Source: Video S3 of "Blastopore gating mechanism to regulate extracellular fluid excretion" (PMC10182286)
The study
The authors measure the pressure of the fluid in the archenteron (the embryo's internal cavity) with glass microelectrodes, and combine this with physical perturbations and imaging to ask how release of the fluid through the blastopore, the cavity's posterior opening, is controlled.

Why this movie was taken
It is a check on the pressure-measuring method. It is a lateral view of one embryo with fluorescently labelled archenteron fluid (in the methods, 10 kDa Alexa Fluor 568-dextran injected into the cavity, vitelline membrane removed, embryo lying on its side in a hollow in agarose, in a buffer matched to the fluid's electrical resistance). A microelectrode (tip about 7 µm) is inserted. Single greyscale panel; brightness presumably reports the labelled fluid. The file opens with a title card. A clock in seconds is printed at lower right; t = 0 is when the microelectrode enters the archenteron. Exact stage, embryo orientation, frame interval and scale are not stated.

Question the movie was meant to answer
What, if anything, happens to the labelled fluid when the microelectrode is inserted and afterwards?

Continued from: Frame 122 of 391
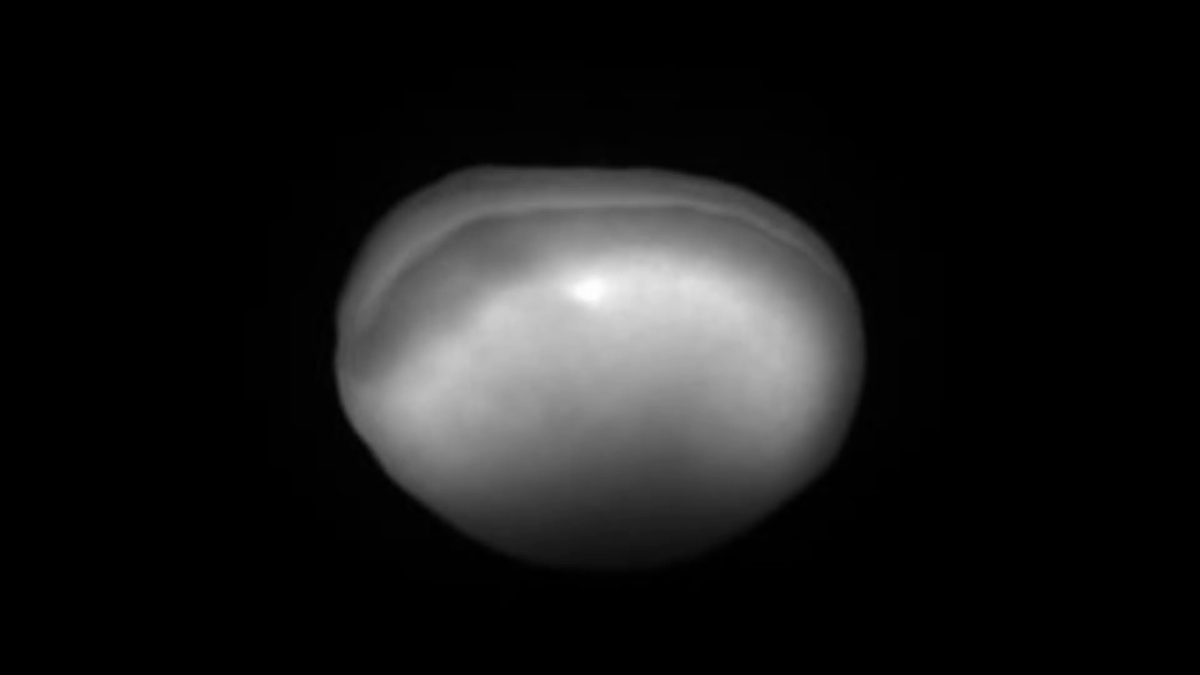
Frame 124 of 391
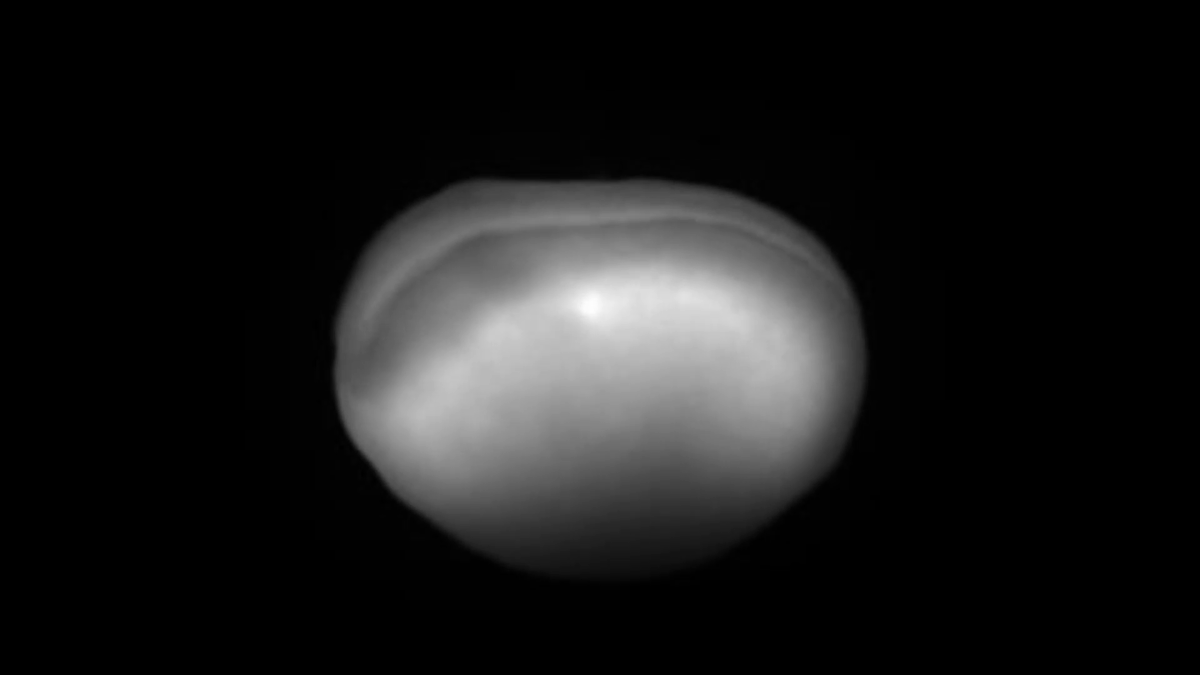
The embryo is still giving way to the probable microelectrode push, and its soft body is beginning to deform. It barely moves at first, then slides ventrally in one larger step. The dorsal ridge and spot travel only about a fifth further than the dorsal margin, so rolling and local dragging of the flank continue, but add less than before. The ventral edge moves least. The body becomes about 1% shallower and slightly longer, as expected if a soft, fluid-filled embryo is flattened against the agarose hollow.

The spot also becomes smaller and rounder, losing its earlier extension along the cavity edge. Dextran leaking toward the viewer would be expected to spread or trail, so this weakens the escaping-pool explanation. A changing contact, with the tip beginning to sink in or the flank meeting the glass at a new angle, fits better.

The archenteron keeps its filled arch and no plume appears at either end. Loading therefore still causes no detectable loss, although without recoil or a visible clock, entry remains unconfirmed.

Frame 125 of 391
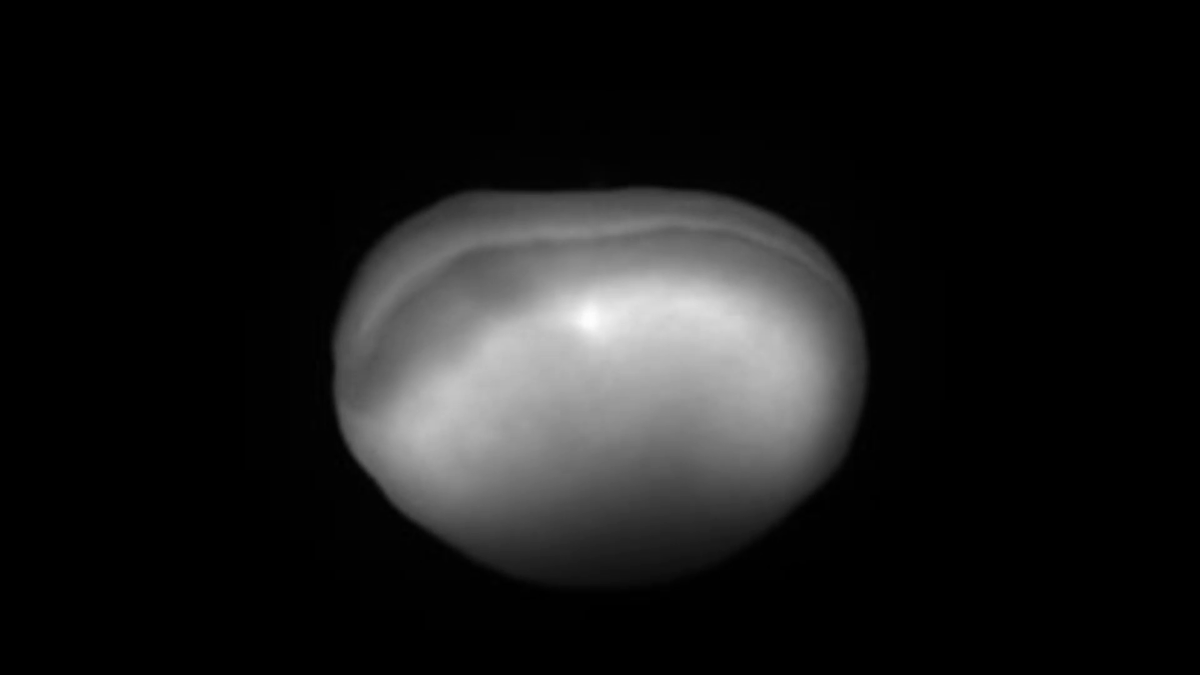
The embryo is still giving way to the probable microelectrode push, and the load is now bending its near flank as well as moving the body. The dorsal and ventral margins slide ventrally by similar amounts, so most of this step is bulk movement. The bright spot and the stretch of ridge above it go somewhat further than the margins, while the ridge toward the rounder end lags, as expected if tissue is pulled in around a point contact. The dorsal outline is pressed flat above the spot, and the body is now about 2% shallower and longer than before contact.

The spot lengthens slightly along the dorsoventral axis, and the dark notch beside it in the dextran arch deepens a little. Dimpling or a changing angle at the glass probably explains both; a very small escape toward the viewer is not excluded. The archenteron stays filled and no plume appears, although squeezing the embryo may have raised its internal pressure. There is still no recoil or visible clock to mark entry.

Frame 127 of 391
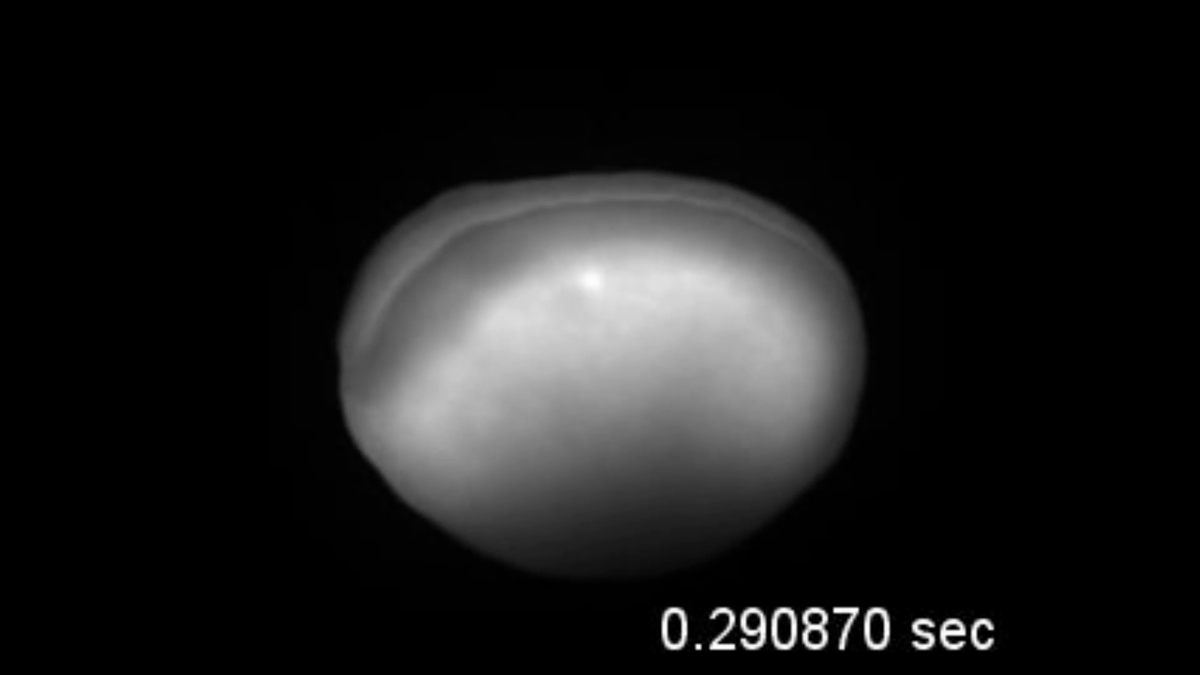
The embryo is springing back dorsally, probably because the tip has broken through and the stretched wall has released its load. The clock appears at 0 s, the authors' mark for entry into the archenteron, with the rebound already under way, and it continues over the next 0.29 s. The bright spot moves furthest, the ridge slightly less, the dorsal margin about half as far and the ventral margin least, undoing roughly a third of the earlier slide. The indented dorsal contour rounds out and the notch in the dextran arch fades, as expected of elastic tissue unrolling and losing its dimple. A small electrode withdrawal could add to this.

A narrow dark strip now crosses the faint glow dorsal to the embryo, in line with the spot. It is probably the shadow of the electrode shaft, which would place the glass on the dorsal side, as the ventral push implied.

The spot shrinks rather than spreading. Because it preceded the marked entry, dextran escaping through a puncture is now a weaker explanation for it. The archenteron stays filled, and no plume appears at the contact or at either end, so tissue may be sealing around the glass, though 0.29 s is too brief to exclude slow leakage.

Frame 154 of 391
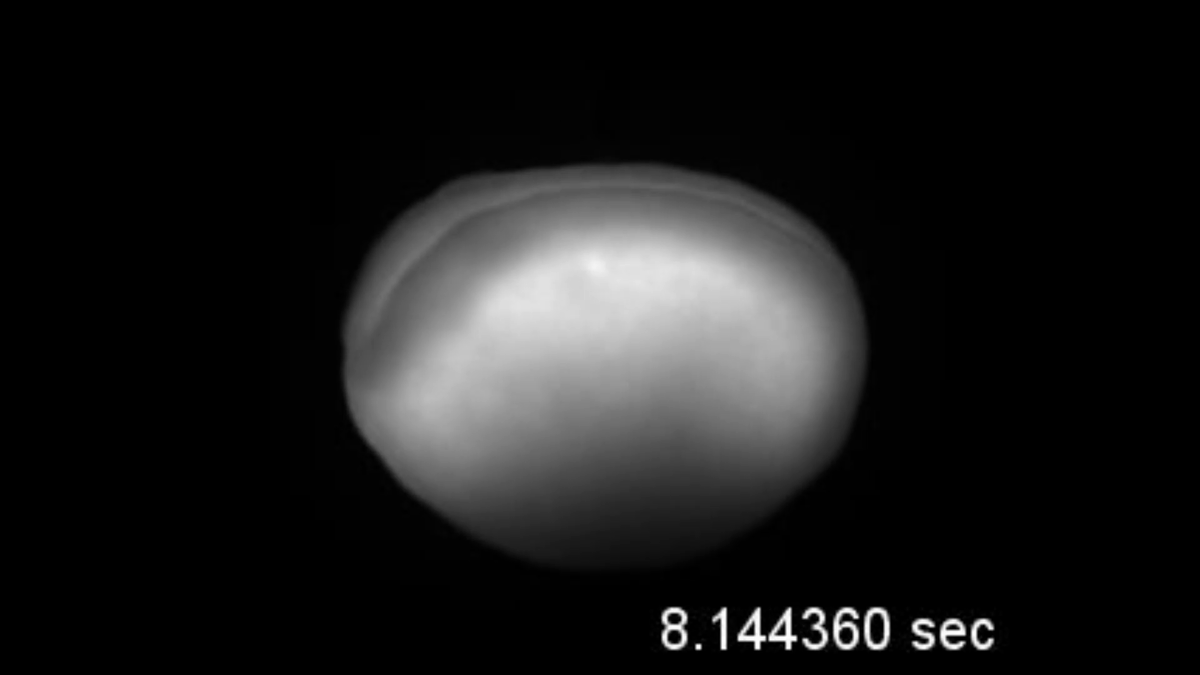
The embryo finishes its rebound and settles with its cavity still full, as expected if the tissue has relaxed around the glass without opening a detectable leak. Most of the remaining dorsal return occurs by about 1.5 s, a little more follows until roughly 4 s, and then the body is nearly still. Fast recoil with a slowing tail is typical of viscoelastic embryonic tissue, though friction in the agarose hollow could also slow it.

The return is incomplete. The roll is mostly undone and the body has almost regained its depth, but it rests about 7% of a body depth ventral of where it began, having recovered less than half of its slide. The settled electrode may be holding it there, or it may have slipped in the hollow.

The spot dims and shrinks mainly during the fast phase, then persists as a small point. It probably marks the tip or the tissue around it, less distorted now that the load is off; escaping dextran should spread or grow. The dextran arch neither sags nor clearly dims, and no plume appears at the contact or at either end. Over 8 s this supports a seal, but not against slow seepage.

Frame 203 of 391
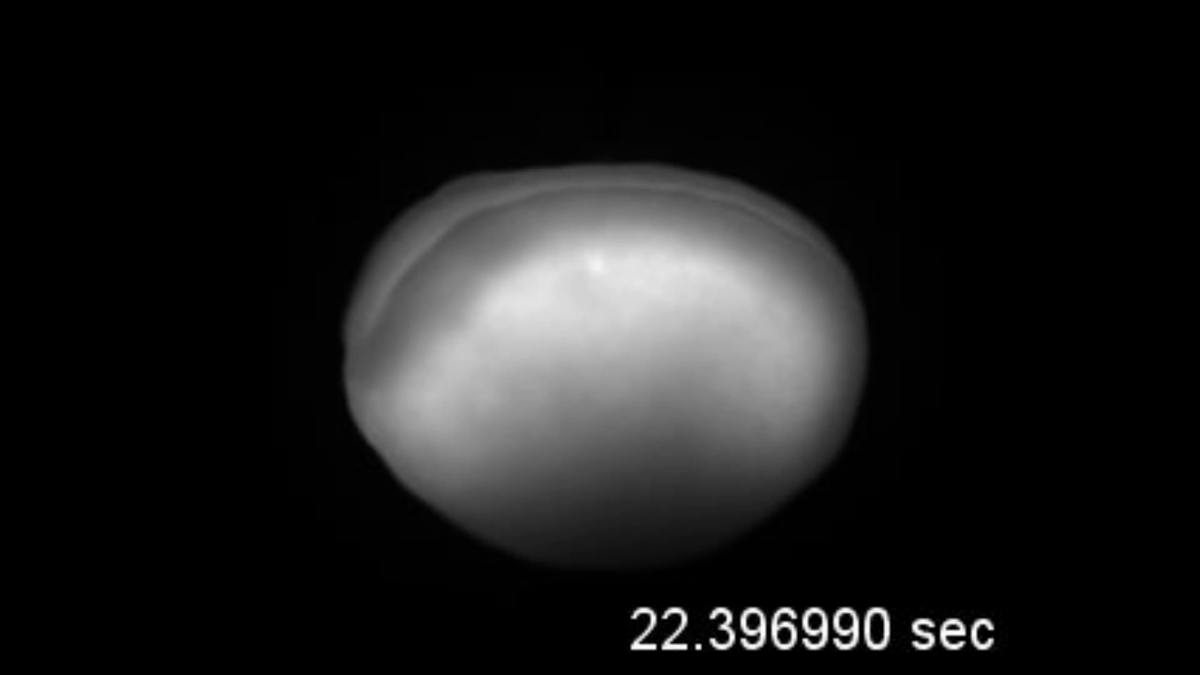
The embryo stays mechanically at rest with its archenteron full, showing no appreciable change from 8.1 to 22.4 s after the marked entry. The dorsal ridge, body outline and dextran arch hold their positions to within a small fraction of a percent of body depth. The rebound is therefore over, although the body remains displaced from where it lay before the push. Either the glass is holding it there, or the remaining stress is too small or too slow to move it.

The small bright spot also keeps its place and size, as does the narrow dark strip dorsal to it, which fits a stationary electrode gripped by tissue better than a growing pool of escaped dextran. No plume forms around the body or at the rounder end where the blastopore probably lies, extending the evidence for a seal to about 22 s.

The buffer is the more sensitive test here, because a tiny loss would barely alter the shape or brightness of such a large cavity. A faint leak toward the viewer could still be hidden against the bright fluid behind it.

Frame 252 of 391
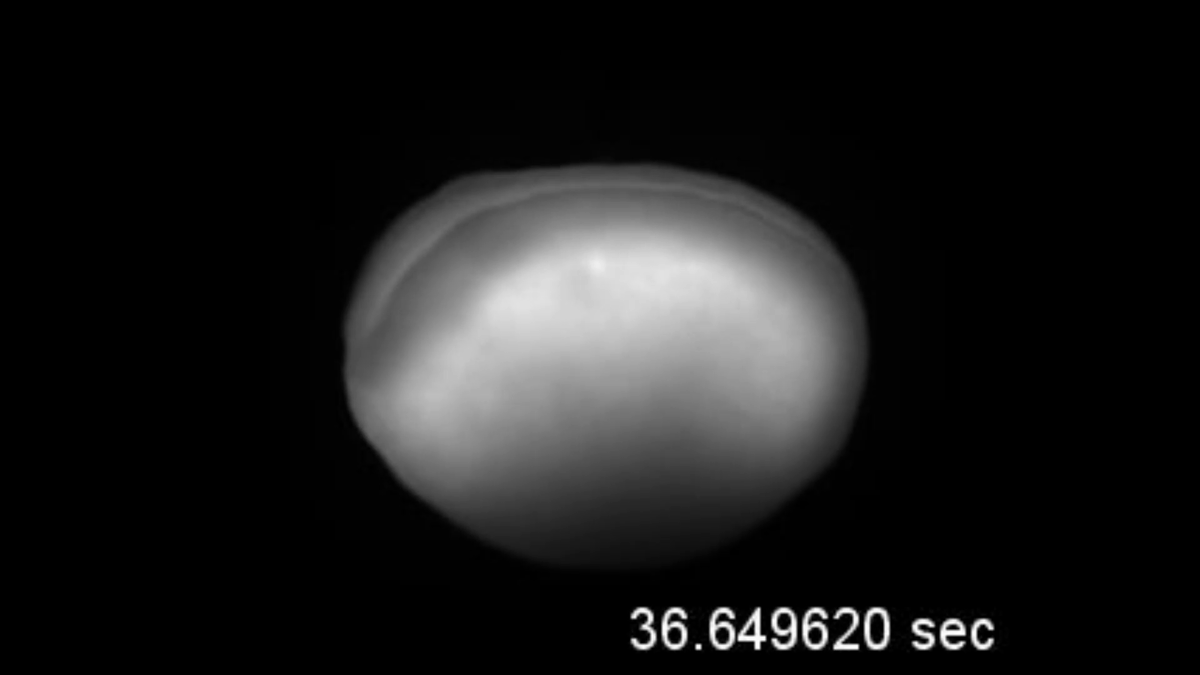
The tissue around the contact begins to change slowly between 22.4 and 36.6 s after entry, while the archenteron stays full. From roughly 27 to 30 s, a broad patch of the dextran arch around the bright spot starts to dim, reaching just over 1% by the end, whereas the arch toward the rounder end and the yolky floor hold steady. The body outline is otherwise almost still. The change is too small to interpret alone, but its restriction to one patch argues against general bleaching or a drop in lamp output.

No plume forms beside the body, so neither the puncture nor the rounder end, where the blastopore probably lies, is releasing detectable fluid. That extends the evidence against a large leak to nearly 37 s.

In other work, wounding Xenopus embryos raises calcium and assembles actin around the damage (PMC10918254), and lysate from wounded embryos makes their epithelia contract within 10–20 s, for 30–90 s (PMC12516192). Cells contracting and thickening near the glass could dim the fluid behind them on this timescale, but nothing here labels that response. Local dilution, a slight tilt, or fluid lost toward the viewer could also contribute.

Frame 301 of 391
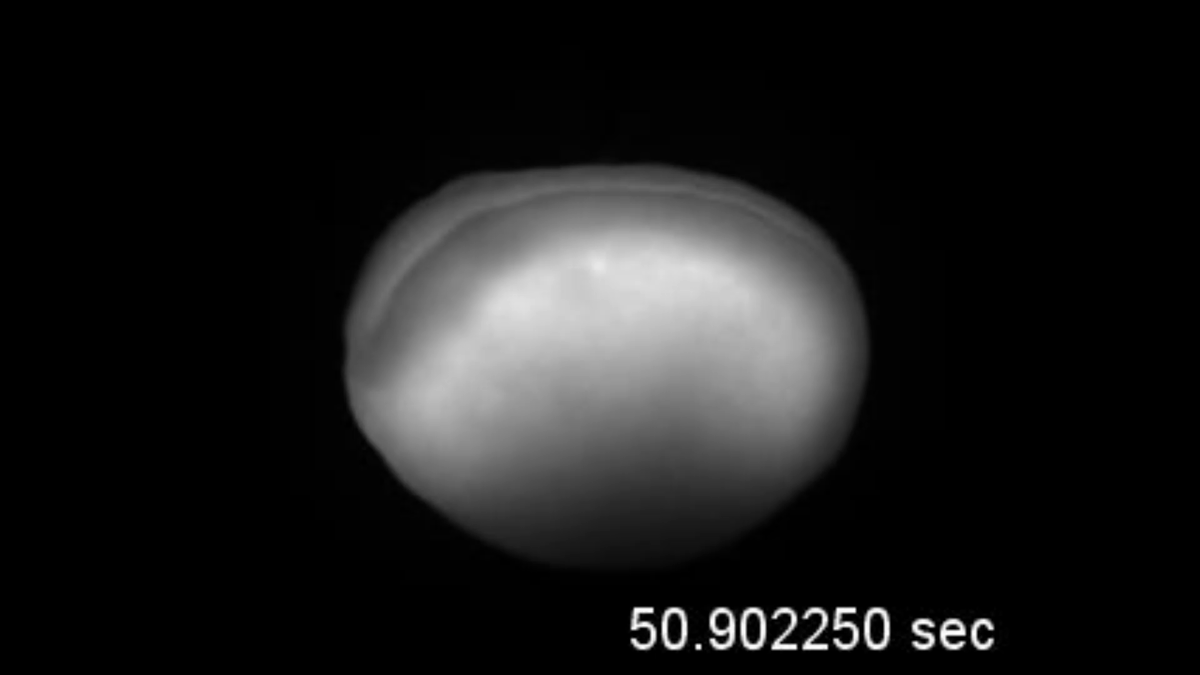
The embryo keeps its archenteron full from 36.6 to 50.9 s after entry, but the slow change around the contact continues. The patch of dextran arch around the spot is now about 3% dimmer than at 22 s, while the arch toward the rounder end and the floor are unchanged. Because the rest of the cavity keeps its brightness, bleaching or flicker does not explain the patch well. Tissue thickening or contracting over the fluid is a likelier cause, with local dilution or a small tilt as alternatives.

The dorsal ridge and margin creep ventrally by about 0.2% of the body depth, while the ventral edge barely moves, and body length does not change. This could be contraction of dorsal tissue, slow creep around the glass, or a trace of roll.

No plume forms beside the body or at the rounder end, so the wall and probable blastopore region have held their dextran without detectable loss for about 51 s. A steady leak would have had longer to collect beside the embryo, although diffusion and mixing would dilute a slow one below detection. Keeping dextran in does not by itself show that pressure is unchanged.

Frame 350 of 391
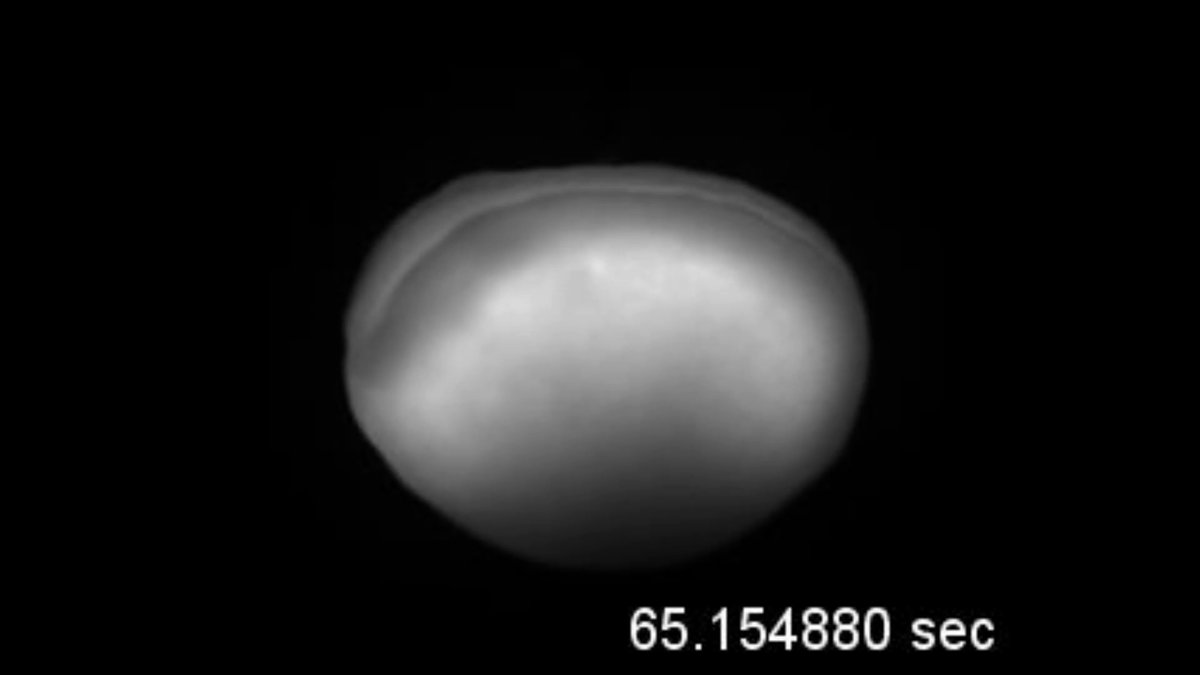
The embryo keeps its archenteron full from 50.9 to 65.2 s after entry, while the slow creep and the local dimming around the contact both continue. The ridge has moved ventrally by about another 0.1% of body depth in the same direction, so this is a sustained drift and not a passing wobble. The patch of arch around the spot is now about 5–6% dimmer than at 22 s, against less than 1% elsewhere in the cavity. Gradual thickening or contraction of tissue over the fluid still fits, but nothing labels it, and dilution around the tip or a small tilt is not excluded.

No plume forms beside the body or at the rounder end, so neither the wall nor the probable blastopore region has released detectable dextran for just over a minute. Any delayed opening of the blastopore triggered by the puncture would therefore have to come later, or be too small to see. A local loss straight toward the viewer could darken the patch without showing against the buffer, although no streak leaves the spot. Slow seepage, or water and ions crossing the wall without dextran, is still not excluded.

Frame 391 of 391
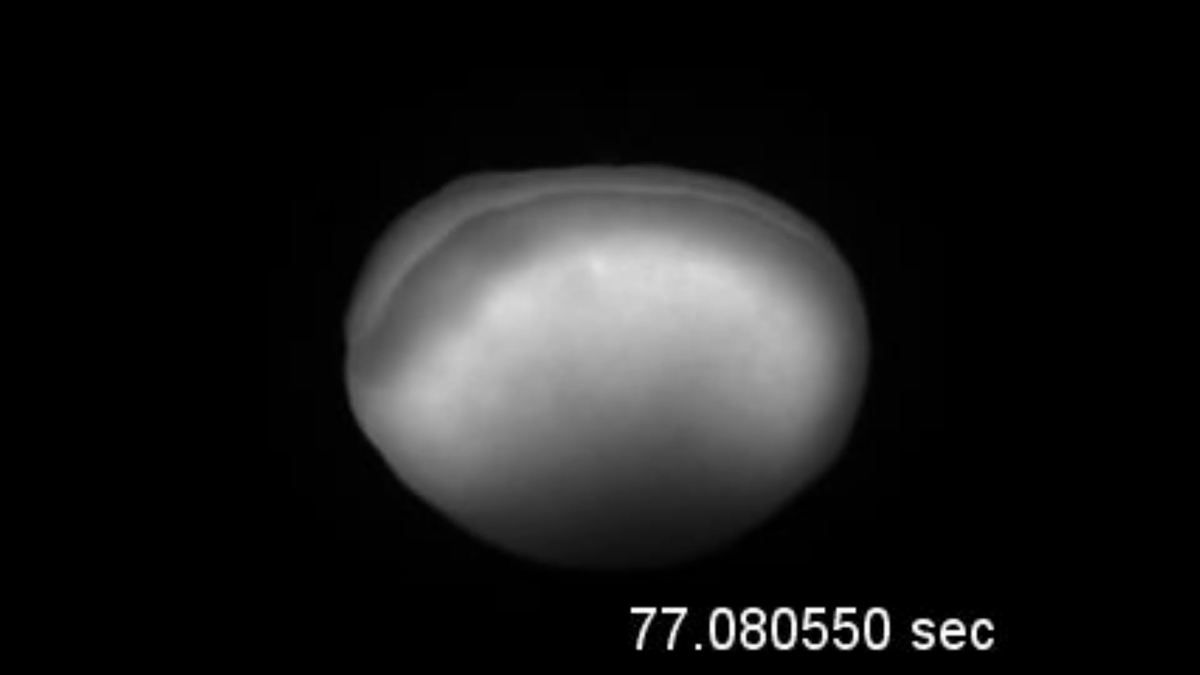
The embryo keeps its archenteron full from 65.2 to 77.1 s after entry, where the movie ends. The local change is still present, with the patch of arch around the spot about 7% dimmer than at 22 s and the rest of the cavity within about 1%. The dorsal ridge has crept ventrally by about 0.5% of body depth since then, and the body is about that much shallower with no change in length. No plume forms anywhere around the body, including the rounder end where the blastopore probably lies, so nothing suggests a delayed opening.

Across the movie, the main response to the electrode is mechanical: the flank yields under the push, recoils around the marked entry, and settles within seconds short of its starting place, while the cavity keeps its dextran. A second, slow and local change follows, possibly contraction of tissue near the glass. This supports the authors' claim for this embryo, and a wall gripping the glass closely is the likely reason, although the seal itself is never resolved. Whether the grip is passive or helped by wound contraction cannot be told. Very slow seepage, loss hidden toward the viewer, dextran-free water and ion loss, or leakage after 77 s remain untested, and pressure is not measured here.

